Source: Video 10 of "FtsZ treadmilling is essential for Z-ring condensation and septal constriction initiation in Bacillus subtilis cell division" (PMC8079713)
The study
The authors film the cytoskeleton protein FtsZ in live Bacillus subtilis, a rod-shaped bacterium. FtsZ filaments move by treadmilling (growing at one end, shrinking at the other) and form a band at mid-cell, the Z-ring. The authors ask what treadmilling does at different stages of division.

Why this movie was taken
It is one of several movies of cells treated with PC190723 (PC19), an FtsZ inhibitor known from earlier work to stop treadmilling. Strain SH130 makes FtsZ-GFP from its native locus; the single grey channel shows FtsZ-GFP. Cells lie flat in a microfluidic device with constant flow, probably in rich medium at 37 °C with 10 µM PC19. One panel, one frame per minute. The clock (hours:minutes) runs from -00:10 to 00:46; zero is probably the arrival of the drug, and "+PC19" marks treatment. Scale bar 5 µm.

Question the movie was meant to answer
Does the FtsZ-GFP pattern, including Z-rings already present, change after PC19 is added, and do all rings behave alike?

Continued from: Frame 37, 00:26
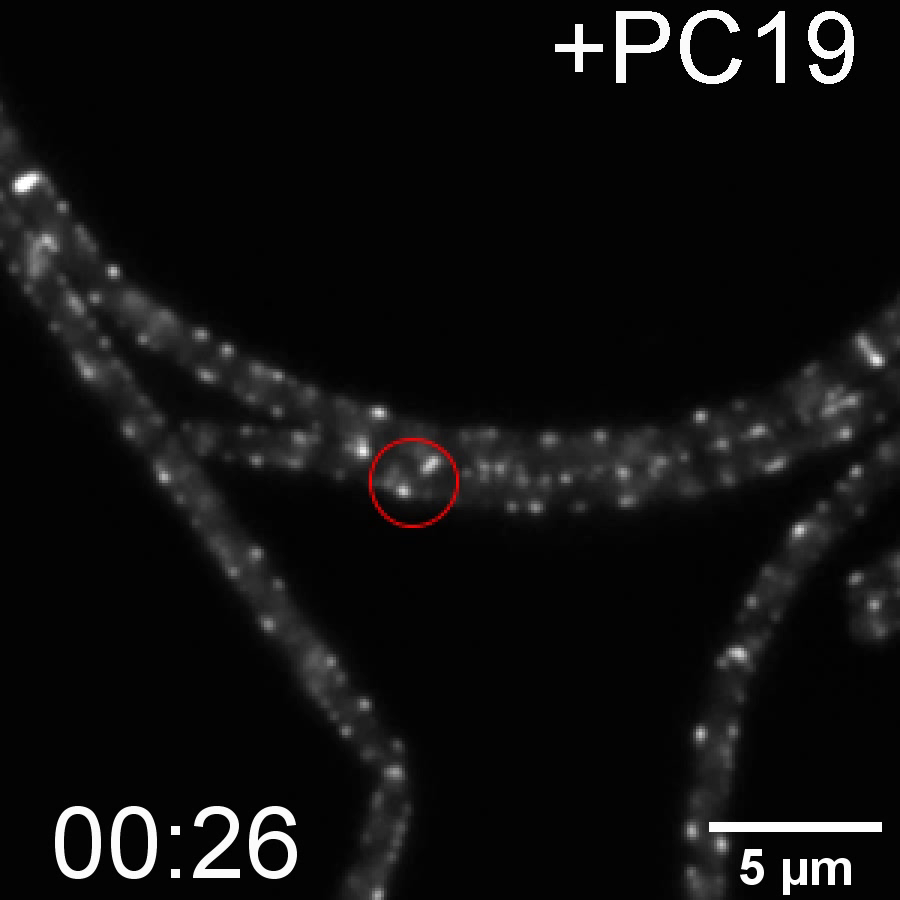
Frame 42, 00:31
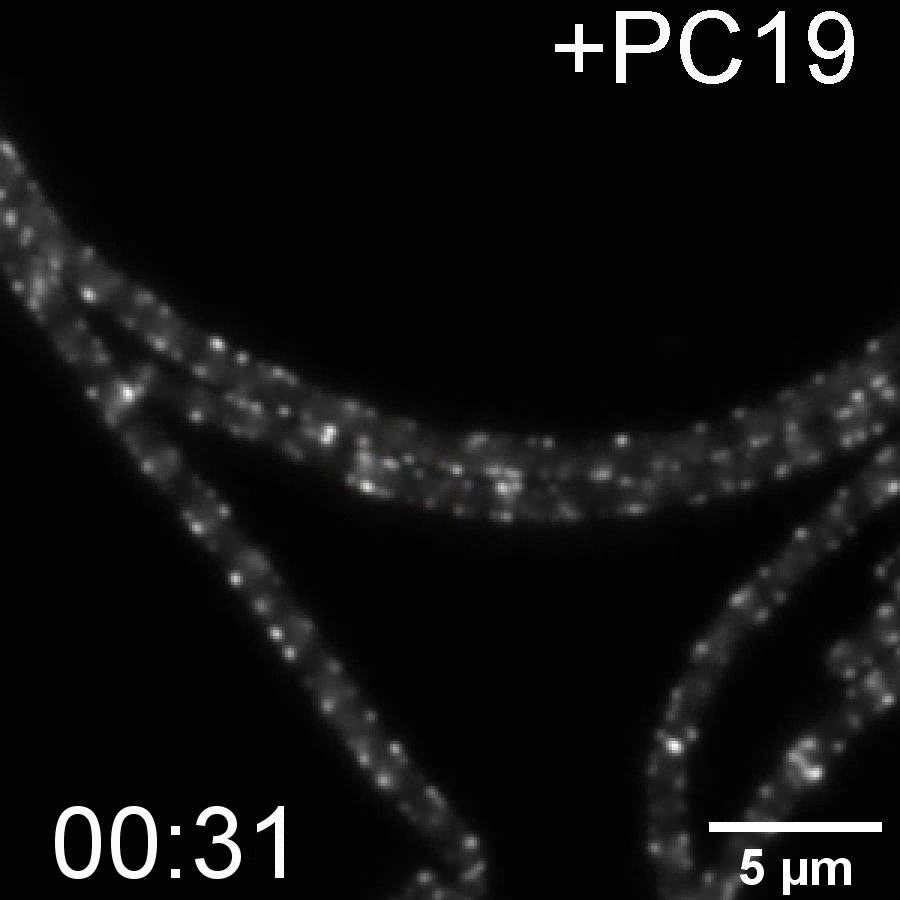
About half an hour into PC19, FtsZ at the circled site still assembles without becoming a ring. The edge bar noted at 00:26 shrinks to one bright focus by 00:28, then FtsZ reappears as short streaks along both sides, leaving an irregular patch by 00:31. The earlier accumulation was therefore transient; probably filaments still associate locally but lack the treadmilling-driven encounters needed to bundle them around one circumference. A chain growing into view carries a similar bright, irregular cluster that stays uncondensed for three minutes, so the failure is not unique to the circled cell.

The committed ring and the possible exception, the narrow bar in the upper chain, both keep their shape until growth carries them out of view between 00:27 and 00:29. The bar's persistence over several frames favours a real ring over a chance view, but whether either ring finished dividing is unknown. In the lower chain, the small spot left by the closing ring holds its brightness through 00:31. From other work, FtsZ stays at the new poles for a while after division until Min clears it [PMC7078482]; PC19 may slow that clearance, although the septum may instead be unfinished.

Foci in the lower chain keep moving apart, so elongation continues near its earlier rate.

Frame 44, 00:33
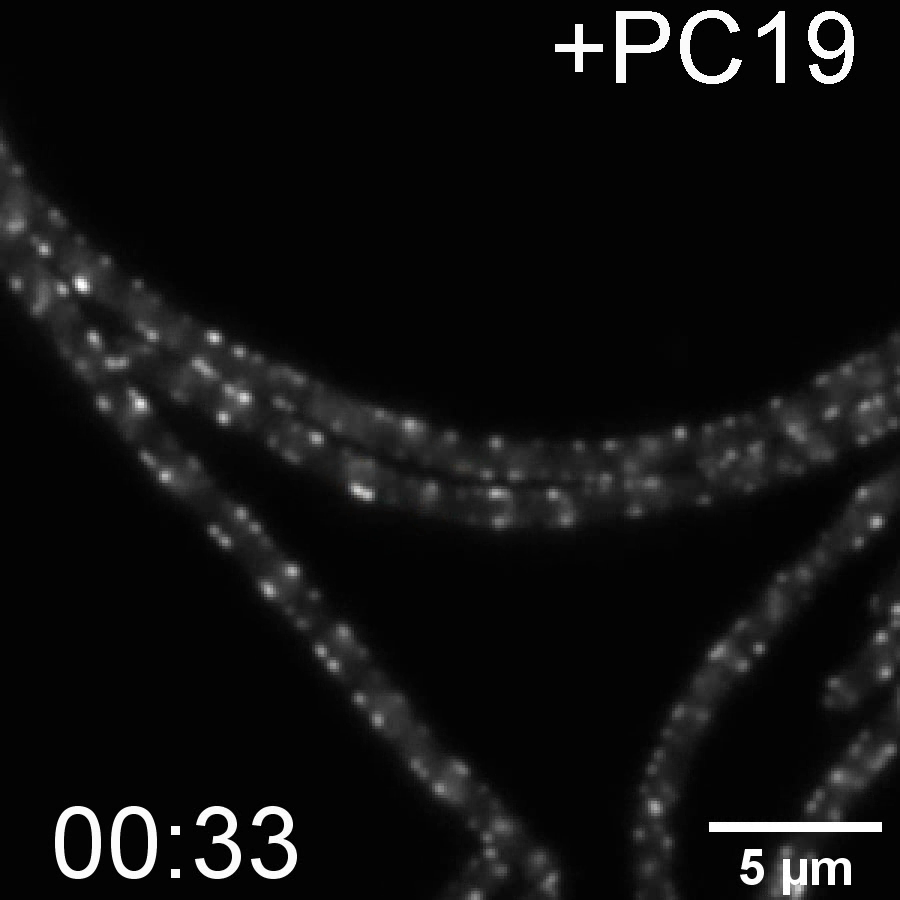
Half an hour after PC19, FtsZ remains polymerised all along these chains, and its local assemblies keep changing without clearly condensing. In the middle chain, now the lower of two adjoining chains, a clumpy cluster resolves by 00:33 into a thin arc joining spots on opposite cell edges. A second arc forms from haze about 1.8 µm away, so FtsZ can still line up around a circumference. Both are dim and seen in only one frame, and their spacing seems short for neighbouring division sites, so they are probably loose assemblies or turns of a helix rather than maturing rings.

The site circled until 00:30, no longer marked, goes the same way: its irregular patch becomes a short, bright bar at one cell edge with no matching partner. The irregular cluster in the newer chain stays broad until growth carries it out of view, again without forming a ring.

In the lower chain, the small focus left by the closing ring dims sharply at 00:33, after about 18 minutes as a bright spot. It may at last be losing FtsZ, though a shift in focus could contribute.

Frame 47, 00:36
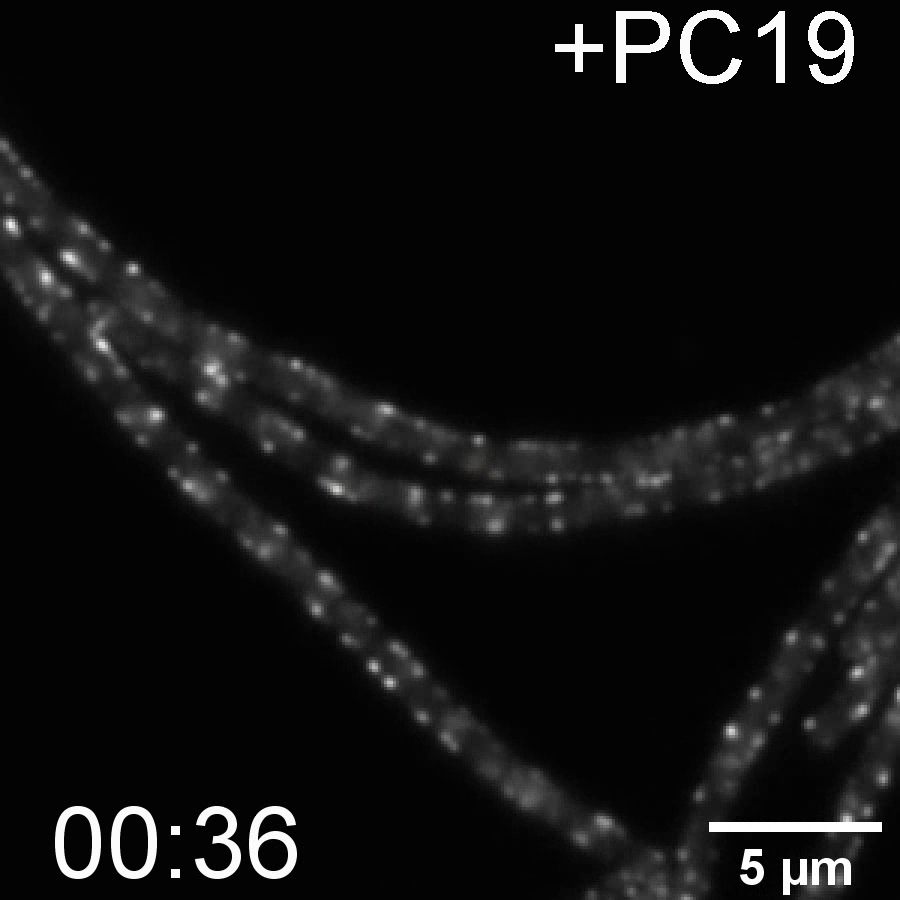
FtsZ can hold a ring-like arrangement for a minute or two under PC19, but it still does not condense it. In the lower adjoining chain, one of the two arcs survives into 00:34, so it was not just a single-frame view as I suggested. It dims at 00:35 and by 00:36 is a pair of spots facing each other across the cell, while its neighbour becomes a hazy patch with one bright edge focus. The one-sided bar at the formerly circled site gains a weak opposite spot but no continuous band, half an hour after FtsZ first gathered there. Probably filaments associate briefly around the circumference without the turnover needed to pack them together; slight rolling could also change which parts of an arc are in focus.

In the hinged limb of the upper chain, now straightening into a curve, foci within one loose cluster trade brightness from minute to minute, so FtsZ is not wholly frozen, yet the cluster stays spread lengthwise.

The bar and its neighbouring patch separate by roughly 10%, so elongation continues, with no compact bright ring among the cells now visible.

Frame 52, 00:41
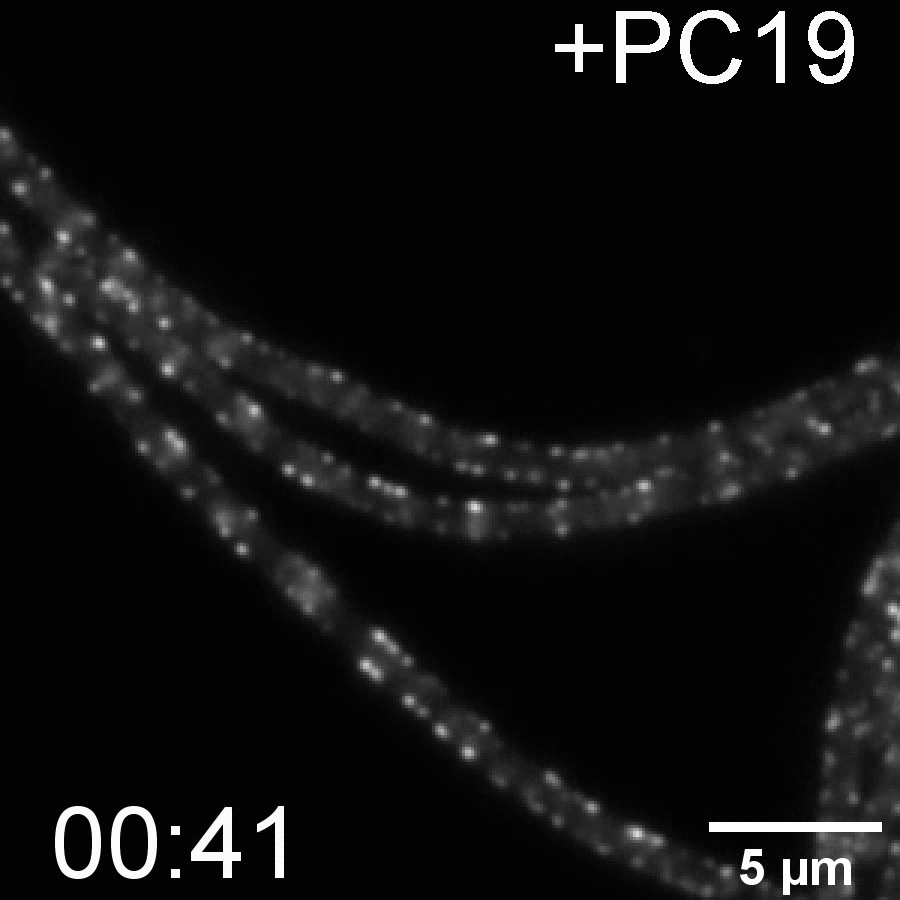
FtsZ still reaches division-like sites 40 minutes into PC19, but without condensing there. In the lower adjoining chain, the spots facing each other across the cell persist throughout, while the neighbouring hazy patch gathers into a thin, full-width band by 00:41, much brighter at one edge. A third, slanted assembly forms from haze at 00:39 and stays dim apart from an edge focus. These sites now lie roughly 2.2 to 2.5 µm apart. Their persistence and spacing weaken my suggestion of passing helical turns: some are probably positioned proto-rings that lack enough bundled FtsZ to mature. Whether the new band lasts is unknown. The formerly circled site, farther along this chain, broadens into a hazy patch by 00:39 and is a loose group of spots by 00:41, so it has failed to condense for 40 minutes.

In the upper chain's limb, now a smooth curve, FtsZ shows both loose forms side by side, a patch over a micrometre long and, next to it, short bars on opposite edges that never join. Filaments thus associate locally, probably without the turnover that would pack them into one ring.

Growth keeps driving the chains along and folds the newer ones into a tight bundle, all studded with foci.

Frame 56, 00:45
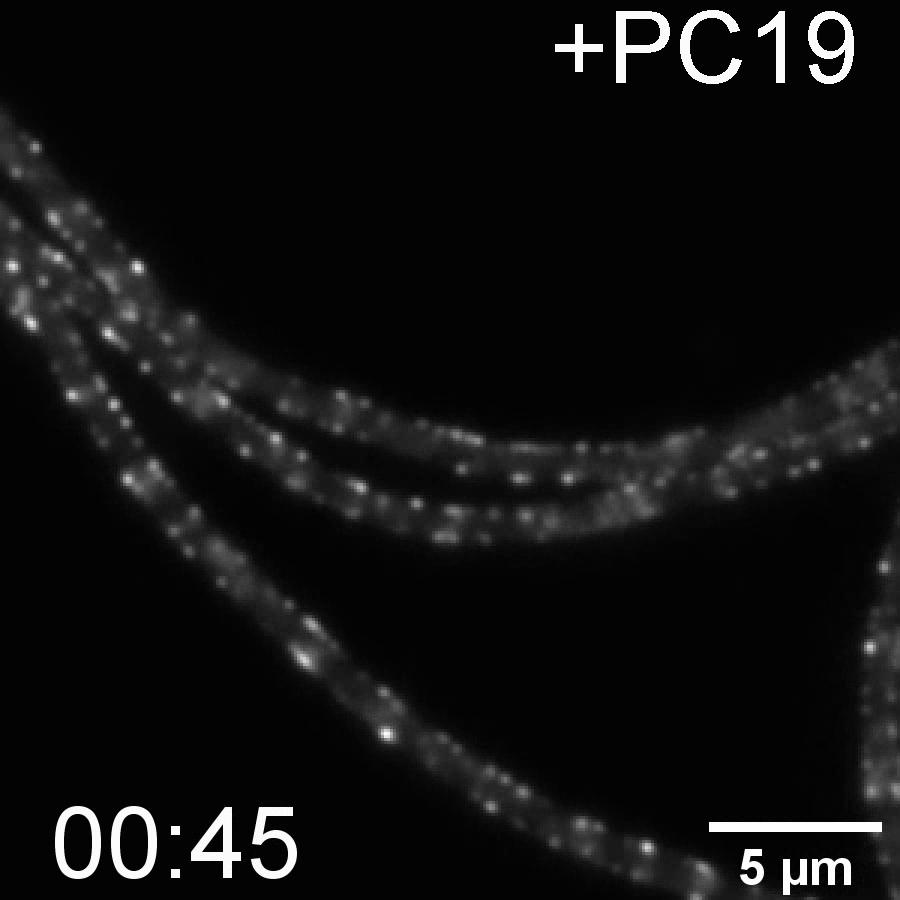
The loose FtsZ assemblies change form under PC19 without maturing. In the upper chain's curved limb, the long patch breaks into spots by 00:43, brightens at one edge and becomes short bars on opposite edges by 00:45, while the neighbouring site, which began as paired bars, ends with one bright edge focus and haze. Patch and paired bars are therefore probably passing states of one uncondensed assembly, though rolling could alter which part is in focus. The persistence of FtsZ at both sites suggests that positional cues still work even though bundling into a ring fails.

In the lower adjoining chain, the thin band seen at 00:41 does not last: it dims, splits into paired edge spots by 00:43, then spreads lengthwise along both edges. Its slanted neighbour becomes a broad patch, partly confused by the adjoining chain.

Assemblies in the curved limb move about 12% farther apart in four minutes, so the cells still elongate near the pre-drug rate, and no compact, bright ring forms.

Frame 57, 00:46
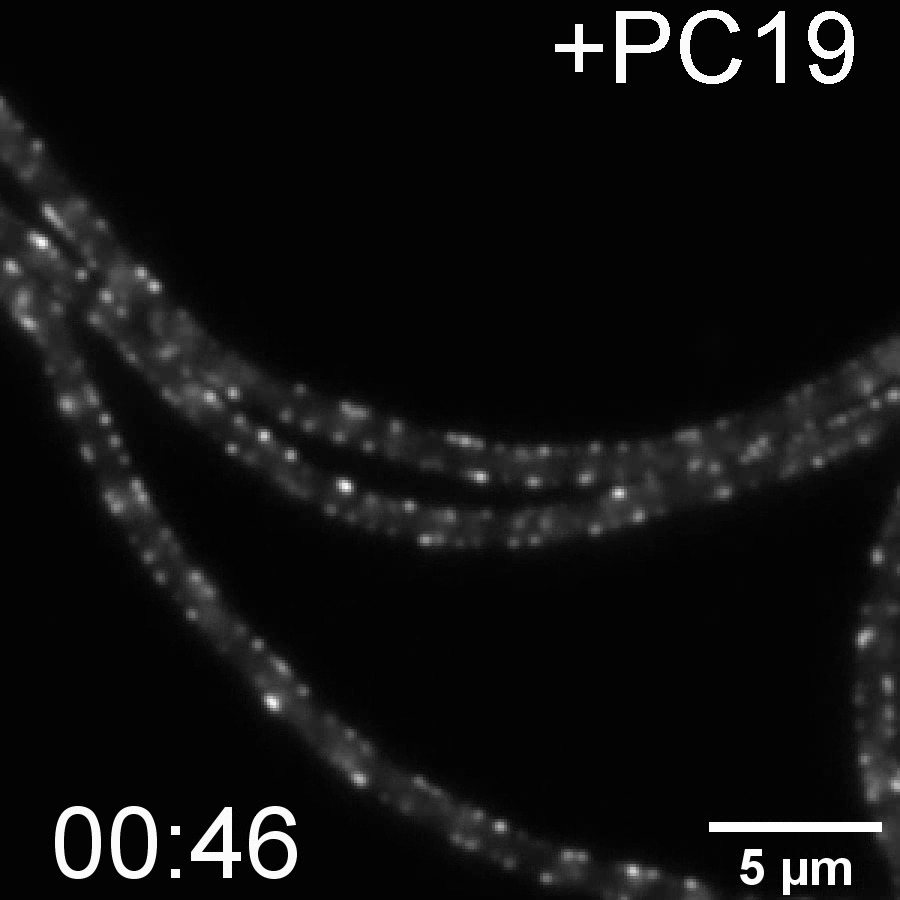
At 46 minutes FtsZ is still reshuffling within uncondensed assemblies, and the last minute brings no sign of recovery. In the upper chain's curved limb, one of the paired edge bars contracts to a compact bright focus while the opposite bar breaks into a row of dimmer spots. At the neighbouring site the single edge focus dims into lengthwise haze. FtsZ therefore still shifts locally, though rolling may contribute, but is not packed around one circumference. The separation of these sites does not change measurably, as expected over so short an interval.

Across the movie, rings did not behave alike. Two dense rings present before PC19 narrowed steadily under the drug, one of them to a spot, while another sharp ring stayed full-width without constricting until it left view. Immature assemblies loosened, the circled site never condensed, and no new site gave a lasting, bright ring despite continued growth. This fits treadmilling being needed to condense FtsZ and becoming less necessary once a ring matures, but treadmilling was not resolved here, and division was not confirmed at either narrowing ring.

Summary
FtsZ filaments bind the inner membrane, exchange subunits with a cytoplasmic pool and normally condense at mid-cell into a Z-ring that guides septal wall synthesis. Before PC19 (-00:10 to -00:03), these cells carried FtsZ through loose bands, full-width rings and a compact ring that faded as if finishing division. By 00:01, within one frame, FtsZ-GFP foci studded the membrane and the diffuse glow had dimmed, so the drug probably moved free FtsZ into stable polymers; the fading ring also brightened again. The rings then diverged. The lower chain's dense ring, narrowing since before the drug (1.1 µm at -00:10, 0.9 µm at 00:00), kept narrowing to about 0.5 µm by 00:14. The upper chain's ring shortened from about 1.1 µm at 00:14 to 0.8 µm by 00:24. Both fit constriction. The middle chain's sharp ring stayed full-width and uneven until it left view near 00:21, and immature bands dispersed. From 00:24 to 00:46, FtsZ formed patches, paired edge spots and a brief thin band at 00:41, but no new lasting, compact ring. The cells kept elongating, so general growth arrest does not explain this failure.

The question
The movie answers partly. The FtsZ pattern clearly changes: compare the sharp bands at -00:10 with the scattered foci at 00:14, 00:36 and 00:46. Rings do not behave alike. The lower and upper chains' dense rings narrow, while the circled site never condenses in over 40 minutes and other bands loosen. This fits treadmilling being required for early condensation and becoming less necessary after a ring matures; other work finds that septal synthesis continues in B. subtilis after PC19 arrests treadmilling [PMC10994842]. Completed division is not shown, because one ring left view and the other lingered as a spot. Treadmilling cannot be seen at one frame per minute, and this movie has no parallel untreated control, so the link to treadmilling rests on other work.

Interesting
1. A bright ring may not be a committed one. The middle chain's sharp ring at -00:10 can be followed to the uneven band at 00:14 and stayed full-width until it left view, while rings of similar sharpness constricted. Recruitment of septal synthases may matter more than FtsZ amount. Confidence is moderate; co-imaging Pbp2B with FtsZ before treatment would test it.

2. Positional cues may survive the drug. Loose assemblies recurred at sites 2.2 to 2.5 µm apart around 00:41, suggesting that placement and condensation are separable. Confidence is low to moderate, given few sites; labelling nucleoids and testing *noc* or *min* mutants would help.

3. FtsZ retains some dynamics. Foci traded brightness through 00:46, perhaps by subunit exchange, filament diffusion or incomplete inhibition. Confidence is moderate that assemblies change but low about the cause, because cells may roll. Fast TIRF, single-molecule lifetimes and a PC19 dose series would distinguish these.

4. PC19 may trap FtsZ at late septa. The lower chain's ring stayed a bright spot from 00:14 to about 00:32, and the long chain's fading ring regained FtsZ at 00:01. Normally Min clears FtsZ from new poles [PMC7078482]. Confidence is low to moderate, from two sites; a membrane dye would show whether these septa had closed.

